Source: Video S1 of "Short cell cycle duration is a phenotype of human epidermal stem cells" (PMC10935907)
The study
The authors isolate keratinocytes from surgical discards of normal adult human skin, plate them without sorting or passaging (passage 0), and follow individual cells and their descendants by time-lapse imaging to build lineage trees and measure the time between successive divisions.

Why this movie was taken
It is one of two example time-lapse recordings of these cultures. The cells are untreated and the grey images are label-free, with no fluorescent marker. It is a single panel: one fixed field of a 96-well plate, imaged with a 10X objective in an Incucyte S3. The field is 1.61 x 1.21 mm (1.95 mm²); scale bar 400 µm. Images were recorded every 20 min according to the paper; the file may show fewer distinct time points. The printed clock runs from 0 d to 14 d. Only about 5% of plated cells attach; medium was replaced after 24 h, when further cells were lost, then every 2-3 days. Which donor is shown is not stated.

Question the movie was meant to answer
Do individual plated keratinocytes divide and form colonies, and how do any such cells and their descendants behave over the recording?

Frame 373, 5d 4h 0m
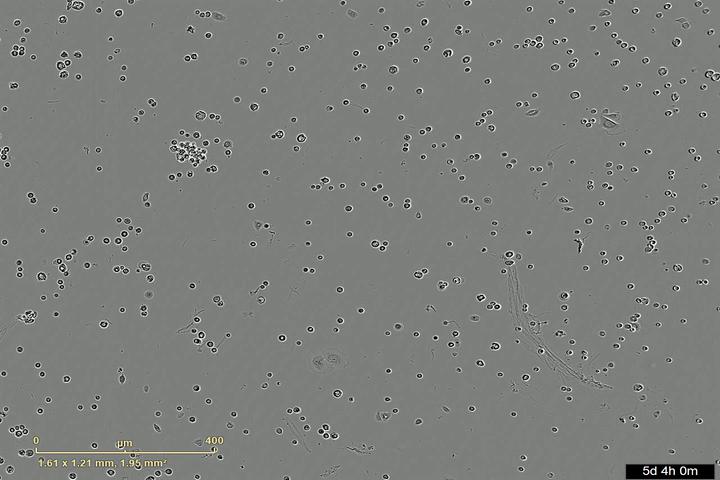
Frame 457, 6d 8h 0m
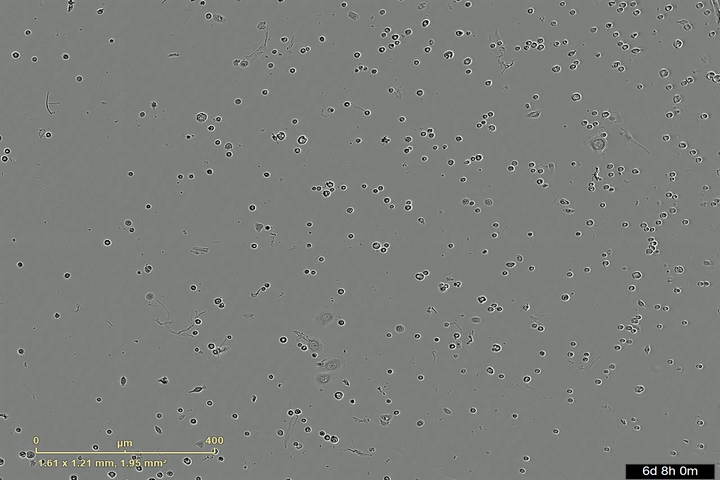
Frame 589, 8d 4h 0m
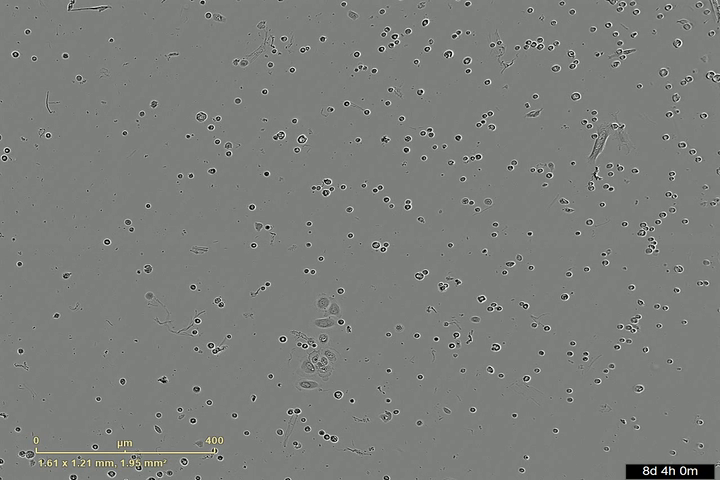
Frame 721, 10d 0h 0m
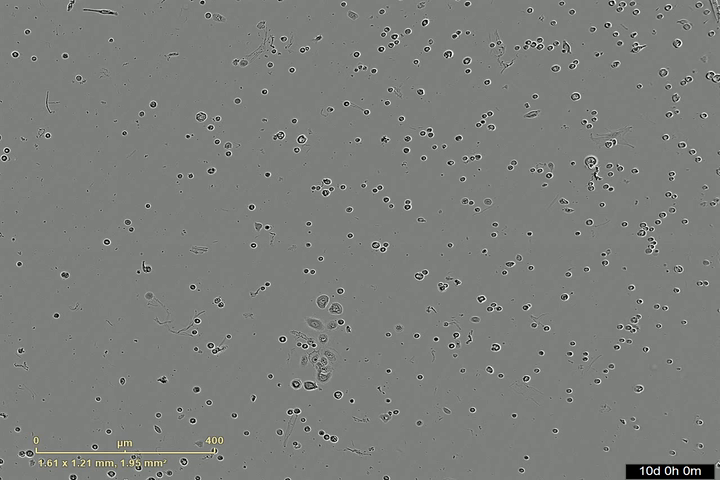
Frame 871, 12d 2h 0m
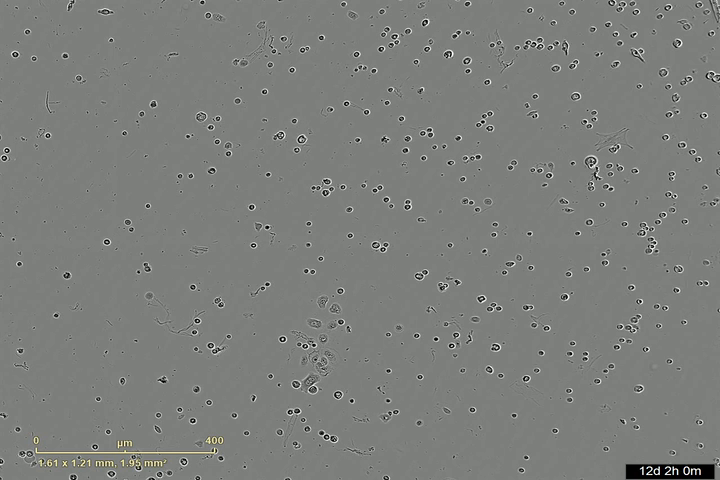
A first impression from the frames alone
The clone stops by generation, not by clock: no fourth-generation cell completes another division. Frames and notes: the logged divisions fit a tree of 1, 2, 4 and then 6, leaving about twelve fourth-generation cells and two third-generation sisters. The fastest branch reached generation four at 7d 6h 40m and 7d 8h 40m after cycles of about 19-21 h, then did not divide again. Slower cousins in the same colony still divided at 8d 17h 20m and 8d 18h 40m, about 34-36 h later, and they too stopped at generation four. A single stop signal reaching all cells at one time would not easily halt the fast branch first. Inference: division allowance may have been set by inherited dilution of a factor or by a fixed number of transit-amplifying rounds. The pair that stopped at generation three, and one later failed mitosis, show the limit is not absolute. This is one clone, with some grandparent links uncertain and a count uncertain by about one.

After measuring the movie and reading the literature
Skin-cell clone stops after four rounds
One small clone of human skin cells divides for up to four rounds and then stops at 14 cells, but one clone cannot show whether its cells counted rounds or ran out of time, and one last-round cell began a fifth division and failed to split.

What the counting idea needs, a comparison of final generation with birth time across many stalled clones, could not be run: one such clone was found and the authors' division spreadsheet was not available. The nearest check came out against it. In Fig. S1, two of four printed differentiating trees end at unequal generations, and the two even ones have only four and two cells.

The tree itself is right. One human keratinocyte founds a clone that divides for up to four rounds and then stays at 14 cells until day 14. I retraced it at 40-minute steps through the main division period. Divisions fall at about 96 h, then 132 and 135 h, then 156-182 h. Six of eight third-generation cells divide again, at 174-210 h; one sister pair, born at 157.5 h, never does. The end is 12 fourth-generation and 2 third-generation cells. One possible swap of two cells leaves every generation number unchanged.

No fourth-generation cell completes another division (0 of 12), but that is true of the deepest level of any stopped clone. What could inform is that 12 of 14 ends lie at one depth. Sisters agree in 13 of 13 pairs, so there are 13 decisions, all in one tree. A rule by generation gets one pair wrong and the best birth-time cutoff two; the fit also favours generation (deviance 5.3 against 9.8). The contrast is real: daughters born at 174-176 h stop while cousins born at 182 h divide. Yet it rests on one pair. Simulated stops by birth time alone give equal evenness in 26-71% of similar-sized trees, against 14% for a profile read roughly from Fig. 2D and almost none for constant probabilities.

One of the 12 fourth-generation cells rounds up at 246 h, becomes two-lobed and falls back to a single cell that looks binucleate. It had entered a fifth mitosis, so stopping at generation four was not complete exit from the cycle.

The paper calls this movie its differentiating colony, reports 52 colonies ending after 1-7 generations, shows proliferating daughters falling toward the last round, and marks binuclear cells. Its text does not compare generation with time. Clones stopping in the same or adjacent generations are known in T cells, and sisters stopping together in mouse intestine. In movie 2, colonies grow past four rounds.

I conclude that this is most likely an ordinary committed clone. Commitment and mechanism are inferred, not seen. Counting is possible but not shown.

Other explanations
1. Generation counter or inherited dilution (about 8%). For: daughters born at 174-176 h stop while W cells born at 181.7 h divide. A generation rule misclassifies 1 of 13 pairs against 2 of 13 for the best birth-time cutoff, and logistic deviance is 5.3 against 9.8; this favours generation, but post hoc and by one pair. Against: Y1/Y2 stop a round early; one fourth-generation cell enters mitosis at 246 h; 2 of 4 printed trees are uneven.

2. A common stop time as sole cause (about 10%). For: simulated birth-time-only stops give this evenness in 62-71% of 12-16-cell trees when fairly sharp and 26-27% when loose, more often than the Fig. 2D profile. The simulation uses assumed cycle spread and sister correlation. Against: the Y and W pairs break the best cutoff; the pair comparison above; movie 2 colonies grow past this time, though donor and medium are not matched.

3. Local contact or damage (about 5%; may contribute). For: Y1, Y2 and the X2 daughters form one flat island from about 7 d 8 h; X1 daughters lie against debris and stay small. Against: Z daughters outside the island also stop.

4. Tracking error: low. The one possible swap changes no generation number.

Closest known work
Nearest: PMC10935907, the source (opened): same colony class, arrest after 1-7 generations, differentiating outcomes rising by generation, binuclear cells. Left as new: only the hand-traced timing of this one tree and the generation-against-birth-time comparison, which is undecided.
- PMC5121331 (opened in passages): T-cell clones cease dividing in the same or adjacent generations. Same pattern, many clones; different cells.
- PMC9708068 (opened in passages): in mouse intestinal organoids 97% of sister pairs stop or continue together, ignoring death. Same sister agreement; different tissue.
- PMC13473582 (opened in passages): 32 bone-marrow stromal colonies, with variable numbers of non-dividing cells and correlated division times. Different cells.
- PMC3628097 (abstract only): human keratinocyte paraclones with limited growth.
The keratinocyte time-lapse studies cited by the source (Nanba, Roshan) did not appear in my searches and were not read.

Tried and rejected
- Automated mitosis detection by halo spikes: passed 1 of 14 known events, so it cannot show absence of later mitoses; the constant count of 14 is used instead.
- A second stalled clone at upper right of the main movie: looked like a division at 3 d 7 h, but 40-min frames show a separate spindle-shaped cell arriving. Rejected.
- A pair at the right edge near x 390, y 420: a second cell already present moves around the first; no division seen.
- A stalled clone elsewhere: coarse looks at the upper right of the main movie and the upper left and lower right of movie 2 showed isolated large or static cells and growing colonies, none with a traceable stopped tree. Not exhaustive.
- Medium changes: one clear disturbance at frame 445, 6 d 4 h, not aligned with the stop; later changes were not resolved, so medium exhaustion is untested.

